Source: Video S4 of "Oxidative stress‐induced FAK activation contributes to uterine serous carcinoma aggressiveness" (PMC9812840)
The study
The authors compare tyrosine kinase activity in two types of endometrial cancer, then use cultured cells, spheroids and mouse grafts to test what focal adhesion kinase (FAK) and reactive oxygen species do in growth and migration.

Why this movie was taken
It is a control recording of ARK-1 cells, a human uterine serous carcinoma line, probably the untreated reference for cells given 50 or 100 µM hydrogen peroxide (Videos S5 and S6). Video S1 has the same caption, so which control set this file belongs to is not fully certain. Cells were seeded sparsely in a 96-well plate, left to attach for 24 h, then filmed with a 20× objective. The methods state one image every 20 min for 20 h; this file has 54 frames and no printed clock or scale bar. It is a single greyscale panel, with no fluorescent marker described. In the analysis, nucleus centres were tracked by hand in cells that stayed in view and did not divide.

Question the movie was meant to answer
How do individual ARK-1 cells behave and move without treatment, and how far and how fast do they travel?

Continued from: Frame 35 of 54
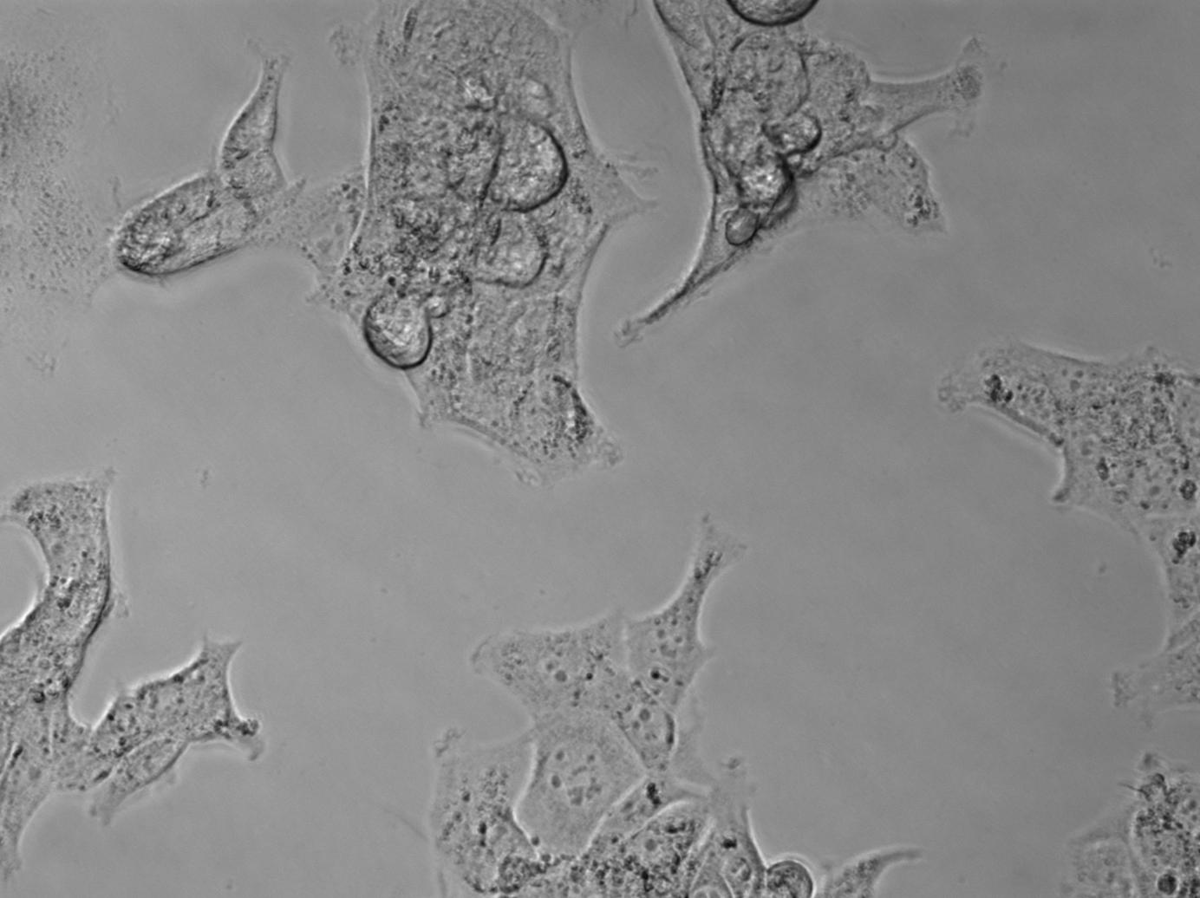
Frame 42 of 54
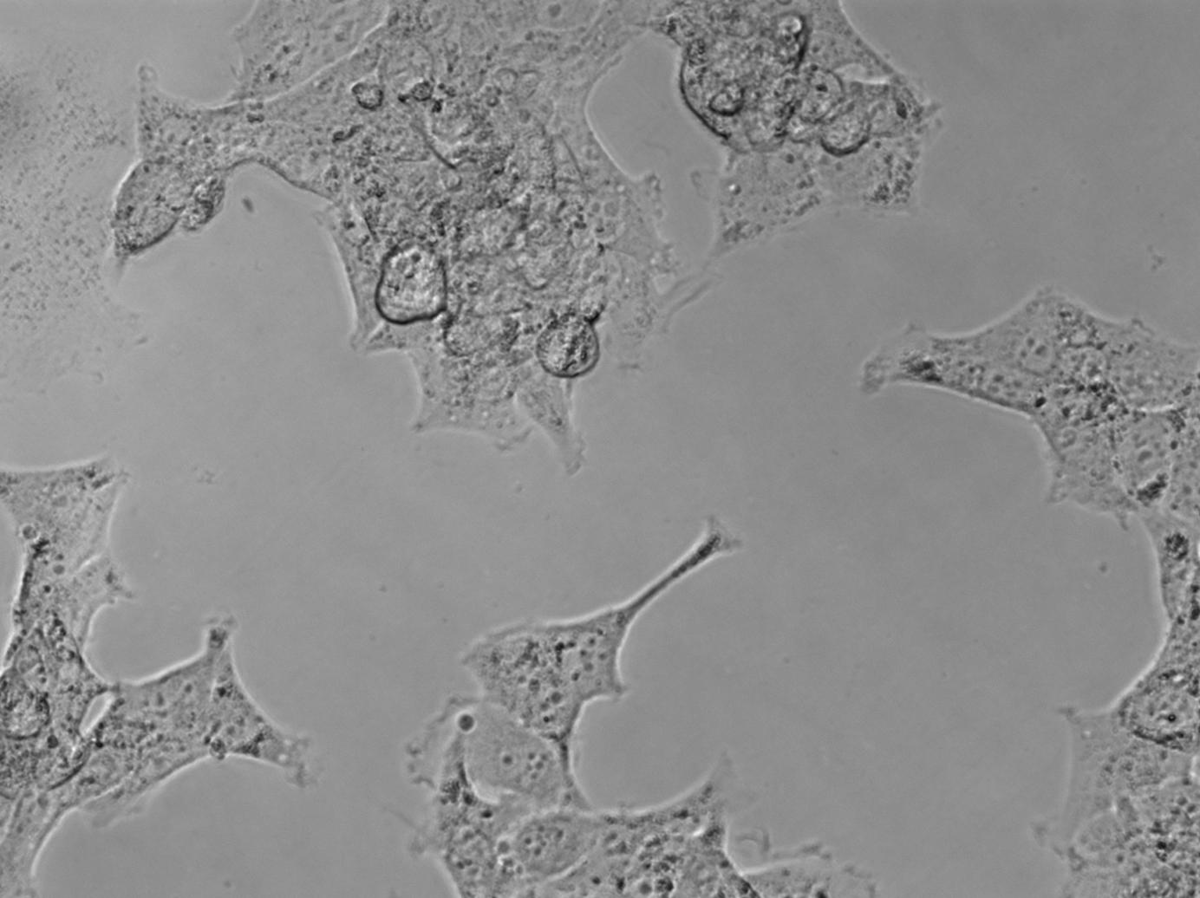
Over these roughly 140 minutes, spreading and new contacts outweigh detachment, one flat cell divides, and one group makes real headway. The large flat lower-centre cell, so far the steadiest in the field, draws in to a sphere within about 20 minutes. Its chromosomes lie as a bar across the middle, appear as two parallel bars in the next image, and give way to two round daughters in the one after: metaphase, anaphase and completed division. Both daughters soon show nucleoli again, and the upper one is already spreading with a ruffled edge onto bare plastic. The parent would be left out of tracking.

The right-hand group's leading tip advances steadily by a little over one nuclear diameter while fixed specks stay put. Its sheet broadens behind it, as expected if actin-driven protrusion is secured by new adhesions.

The upper-right clump abruptly withdraws its long process, then spreads lamellae toward the central cluster as the two groups join above. The upper-left pair is drawn into a broad bridge to that cluster. The cluster's granular corner cell stretches outward, then apparently rounds in the last 20 minutes beside a leftover pointed sheet. The lower-centre process becomes a thin stalk while its tip stays fixed, suggesting the body contracts against a strong anchor.

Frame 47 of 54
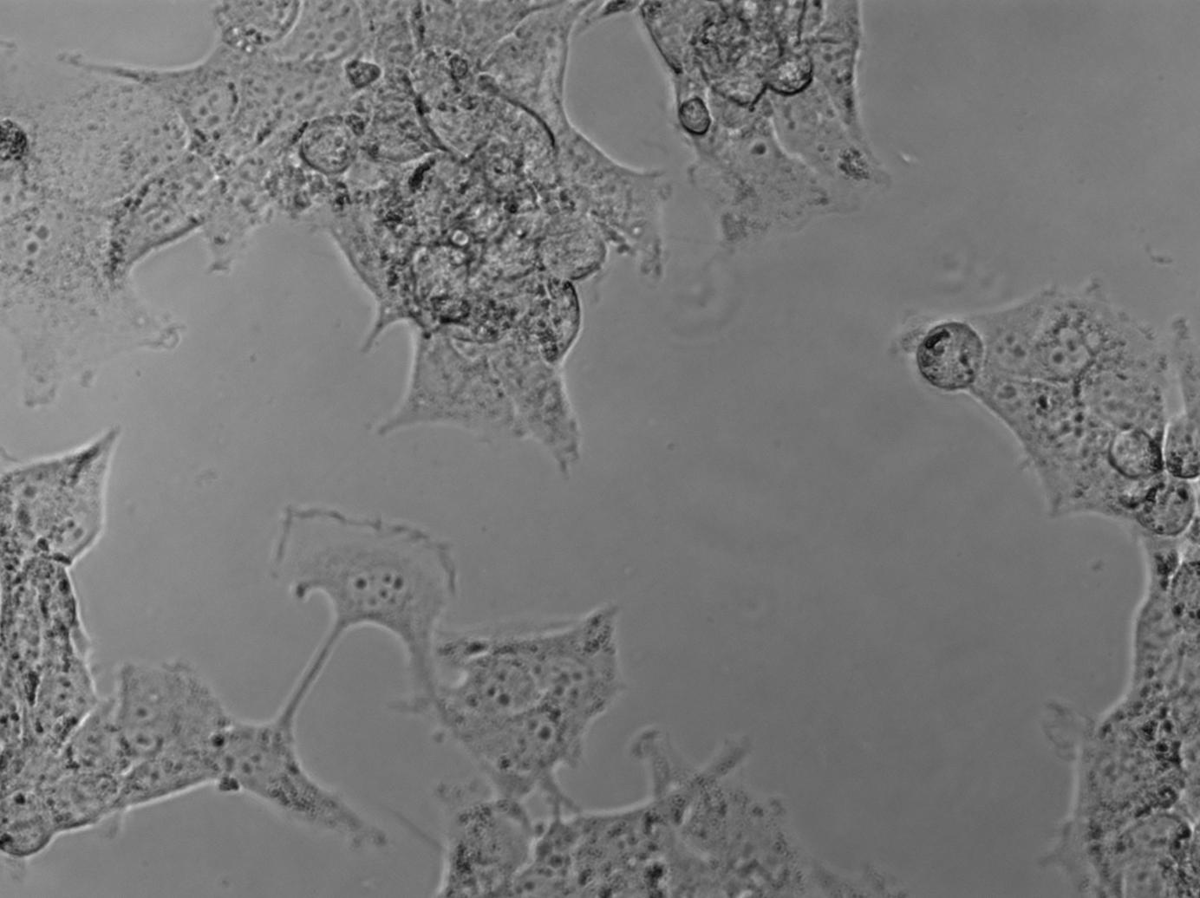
One newborn ARK-1 cell now truly travels: over about 100 minutes, the upper daughter of the cell that divided at the lower centre pushes a fan-shaped lamella over bare plastic and carries its nucleus nearly four nuclear diameters outward, while its sister stays with the group. Its front becomes broad and ruffled, as expected of branched actin growth, while the rear hollows into a tensed arc between two trailing anchors. The front touches the lower-left group on the way, and one rear anchor remains there as a long, thin tether, so detachment lags behind protrusion. In embryonic skin, newly divided mesenchymal cells also migrate fast and persistently for about 3 h [PMC10553821]; whether division primes this cell is a guess from one case.

Its neighbour does not advance: the stalk's fixed tip finally lets go and is withdrawn, leaving a compact polygon.

The right-hand group's leading cell creeps forward, then rounds sharply within the last 20 minutes. The dark bar inside lies against its rim and resembles the dark granule clumps the cell already carried, unlike the faint central chromosome bar of the recent division, so adhesion loss is at least as likely as mitosis.

In the central cluster, the rounded corner cell stays round for about an hour, then seems to lengthen along the cluster's edge with its granules, favouring re-spreading over division, though crowding hides detail.

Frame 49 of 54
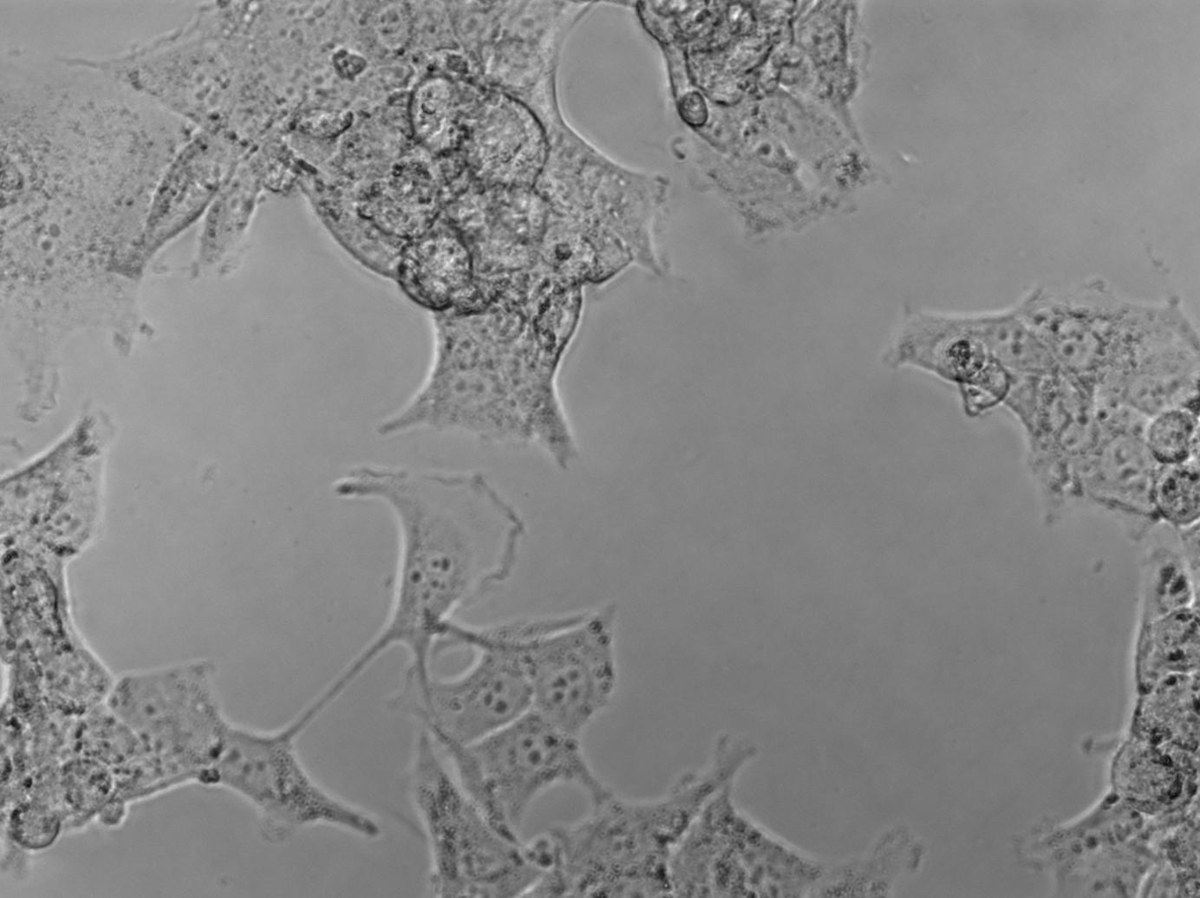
The travelling cell is steering as much as advancing. Over these roughly 40 minutes, its lamella gives up ground on one flank, which hollows into a smooth arc ending in a thick anchored point, while a ruffled edge persists on the other. The nucleus shifts about one nuclear diameter toward that side. Actin-driven protrusion has probably shifted there while contraction dominates the opposite flank. Its long tether still holds, and its rear stays linked to the polygonal neighbours around a small gap.

The right-hand sphere keeps its dark bar against the rim for another image, then, within about 20 minutes, gives way to a pointed flat margin with two small, rough bodies on top, one of them packed with dark granules. The bar was therefore probably a granule clump, and retraction with blebbing fits better than mitosis; no pair of matching daughters appears.

The central cluster draws one pointed corner into a thin fibre, then loses it; its margin settles into a smooth arc beneath sharply rimmed domes. That fits detachment under tension, and the cells there gain no ground.

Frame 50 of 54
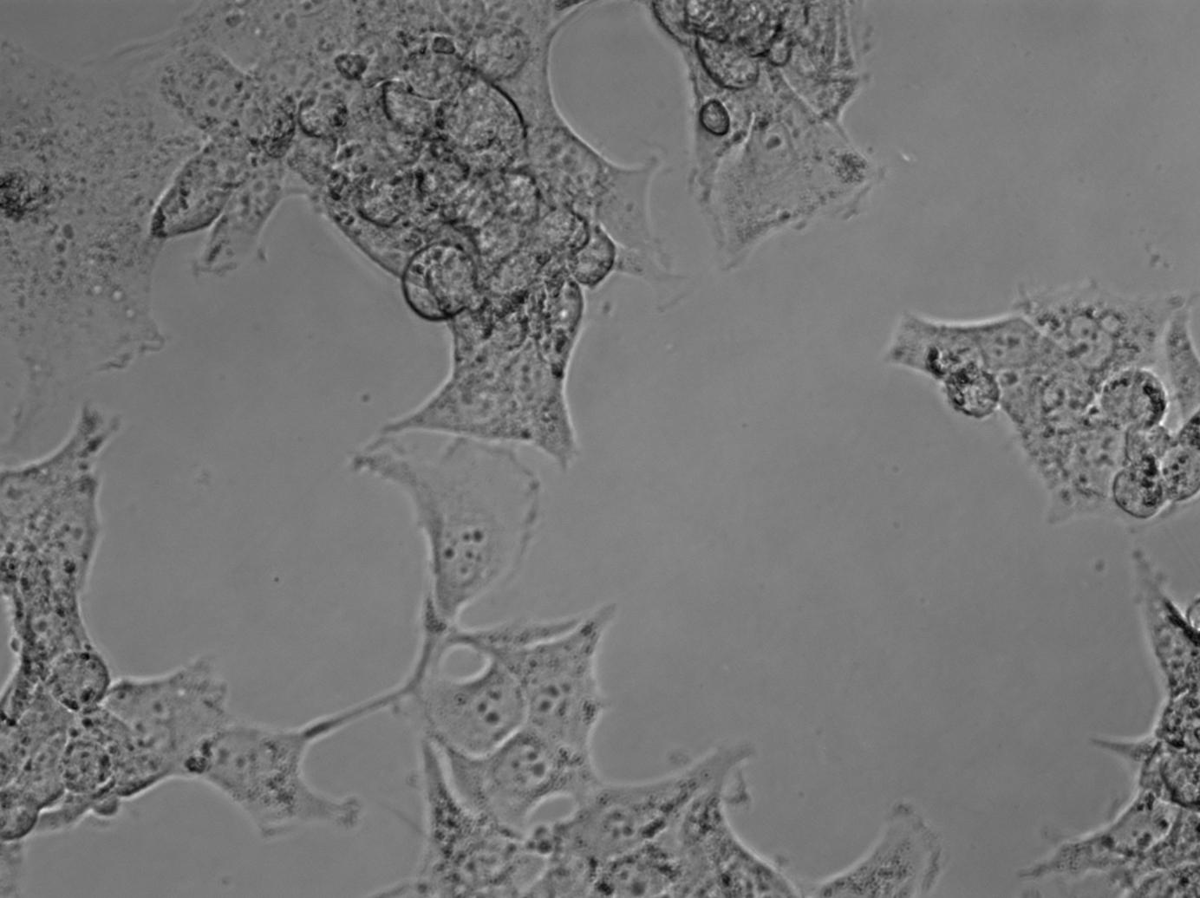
The travelling cell reaches the central cluster within this interval. Its nucleus moves up and further across by roughly two-thirds of a nuclear diameter, and its lamella now meets the cluster's lower sheet, with its hollowed flank partly refilled and its thick corner anchor thinned into a ragged tip. Protrusion has probably resumed there as tension eased. The rear gathers into one narrow neck, and the long tether now bends at the polygonal neighbours instead of running straight to the nucleus, so part of its load has probably passed to them.

Beside the upper-left spindle, the very flat cell fills out its patchy fringe into a continuous, ragged lamella. The spindle withdraws its foot to a blunt, dark end, and the upper-right clump's lower cell flattens to a point.

On the right-hand group, one granular rounded body now dominates, with a clump of dark granules beside it, so two daughters remain unlikely, though overlap could hide one. The column below recoils into spikes.

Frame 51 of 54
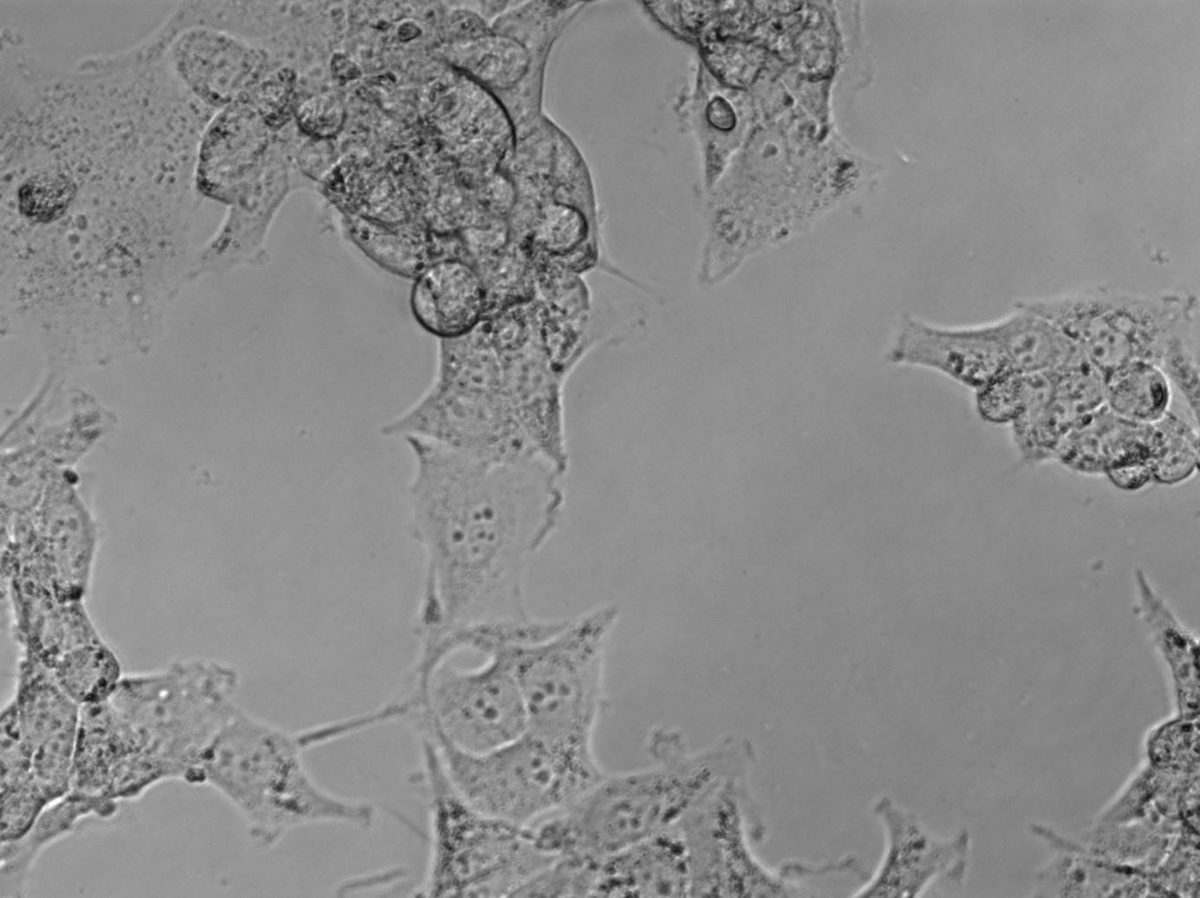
The travelling cell consolidates its new position instead of going further: its nucleus shifts up by less than one nuclear diameter, while its body widens into a nearly straight-sided sheet between the central cluster and the polygonal neighbours. Its narrow rear neck fills out, so contraction there has probably eased as contacts at both ends share the load. The long tether, thinner, now ends at the polygonal neighbours, which strengthens the idea that they carry it.

Elsewhere sheets let go. The central cluster's outer lamella withdraws its pointed corner into a smooth arc within about 20 minutes, leaving fine fibres probably still stuck to the plastic. The upper-left spindle pulls back its dark end and becomes stouter, though its lower foot holds.

The right-hand group keeps its leading tip, but its lower sheet recoils into a row of rounded lobes. The granular body I singled out now sits lower within that margin, so retraction is as likely as division. The lower-left column's top corner puts out a thin new lamella.

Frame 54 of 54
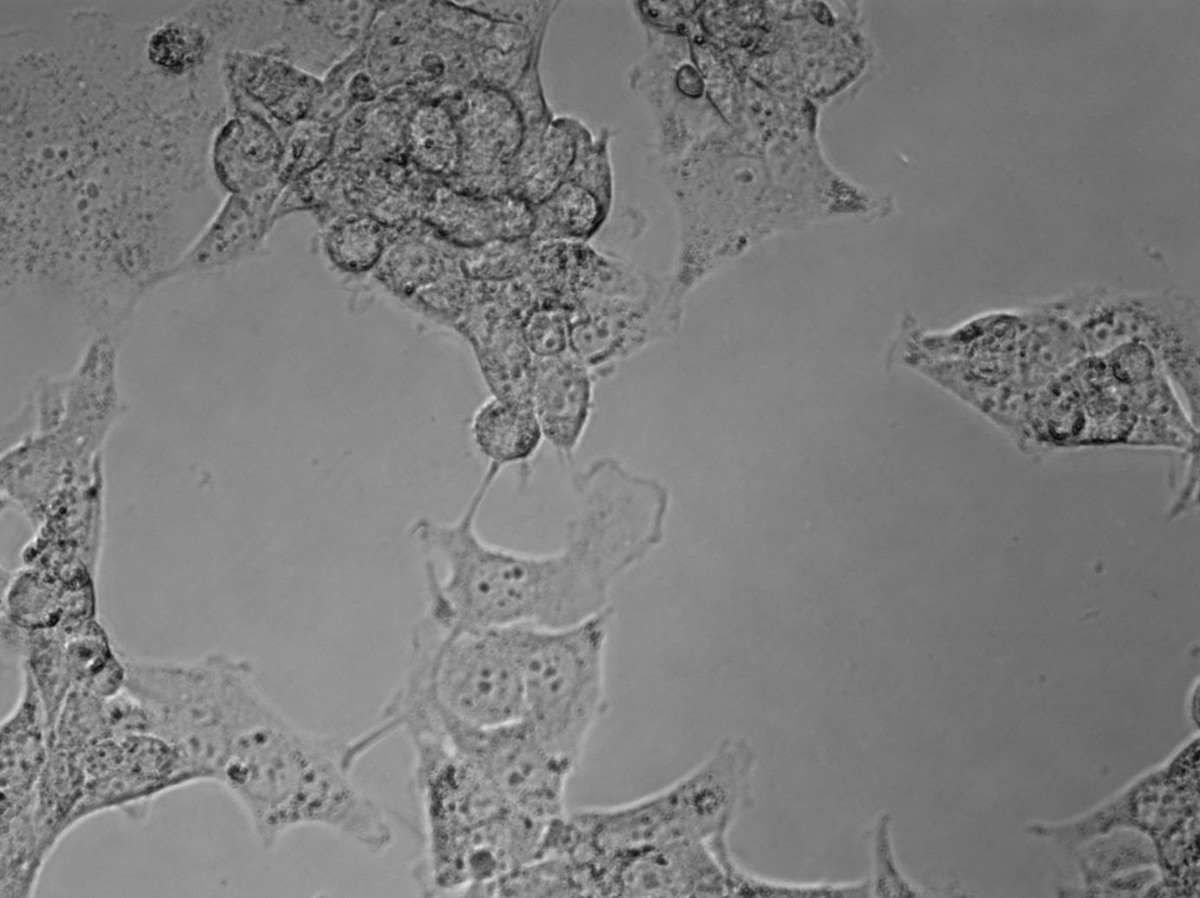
The travelling cell gives back part of its gain and turns. Over this last hour or so, it and the central cluster pull apart: its nucleus returns most of one nuclear diameter toward the polygonal neighbours, while a new ruffled fan grows from its outer flank over bare plastic. Protrusion suppressed at the contact and restarted at the free edge, as in contact inhibition of locomotion, could explain this; simple detachment under tension could too. The cluster's facing sheet draws back last, leaving one cell as a sphere held by a thin strand, with no furrow to suggest division.

The right-hand group's lobes flatten into a sheet with a taut lower edge, so that recoil was reversible. The cluster's flank meanwhile reaches the upper-right clump's lower cell.

A dark granular body slides steadily across the very flat upper-left cell, perhaps a loosely attached or dying cell.

Overall, these presumably untreated cells reshape constantly, but sustained travel is uncommon and partly reversible.

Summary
ARK-1 cells probably move through cycles of actin-driven protrusion, adhesion and actomyosin contraction. Here those cycles mostly reshaped cells in place. At the nominal 20 min per frame, the file covers about 17.7 h.

Cells repeatedly recoiled into rounded, blebbed bodies and spread again, often within 20–40 min, so rounding was usually neither death nor mitosis. Three divisions were clear. One was complete by 1.7 h. Another was a joined pair at 8.7 h, and its daughters separated by 10.3 h. In the third, a flat cell rounded with a chromosome bar at 12.3 h, showed two bars at 12.7 h and was two daughters at 13.0 h. Several other rounding events stayed undecided.

Contacts also turned over: a strand joining the central cluster to its neighbour snapped by 9.0 h and was rebuilt by 10.3 h. Spreading then gained ground, and by 13.7 h much of the central cluster had flattened into a sheet joined to its neighbours, although domes returned later. From 13.7 to 15.3 h one daughter of the third division made a sustained journey behind a broad lamella. It reached the cluster at 16.3 h, then retreated and put out a new fan by 17.7 h.

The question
The movie answers this partly. It shows how the cells behave: they change shape often, bind and pull one another, occasionally divide, and rarely migrate persistently. Frames 1–14 show shape turnover with little travel, and frames 35–42 show a leading tip advancing with its group by a little over one nuclear diameter. Frames 42–54 show the best single journey: nearly four nuclear diameters in 100 min, about one and a half more, mostly sideways, by frame 50, then partial return.

Distance in micrometres and true speed cannot be read, because there is no scale bar or clock and the nominal duration falls short of 20 h. Typical speed needs the hand tracks. Because dividing cells were excluded, those tracks may miss a newborn traveller like this one. Untreated status is probable: the file has 54 frames, like the two peroxide movies, whereas the other control has 73. Nothing here alone tests peroxide or FAK.

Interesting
1. *Tension-bearing bridges between groups (frames 26–35).* Strands snap, re-form and seem to draw cells together, so some nuclear displacement may be passive pulling. Breakage is clear; force transfer is a moderately confident inference. Cut strands with a laser, or use traction microscopy with mild myosin inhibition.

2. *The best traveller is a newborn cell (frames 37–47).* The steadiest flat cell divides, and one daughter soon crosses bare plastic while its sister stays. Newly divided mesenchymal cells in embryonic skin also migrate persistently for about 3 h [PMC10553821]. The lineage is clear; a general link between division and travel is low confidence, since other daughters here did not travel this way. Label histones, align tracks to each division, and compare daughters with non-dividing cells, with and without FAK inhibition.

3. *Retreat and a new front after contact (frames 50–54).* The travelling cell meets the cluster, separates, and protrudes from a free flank, which could be contact inhibition of locomotion. Confidence is low to moderate, from one encounter; a tether failing under tension also fits. Film many two-cell collisions with a Rac activity sensor, with and without FAK inhibition.

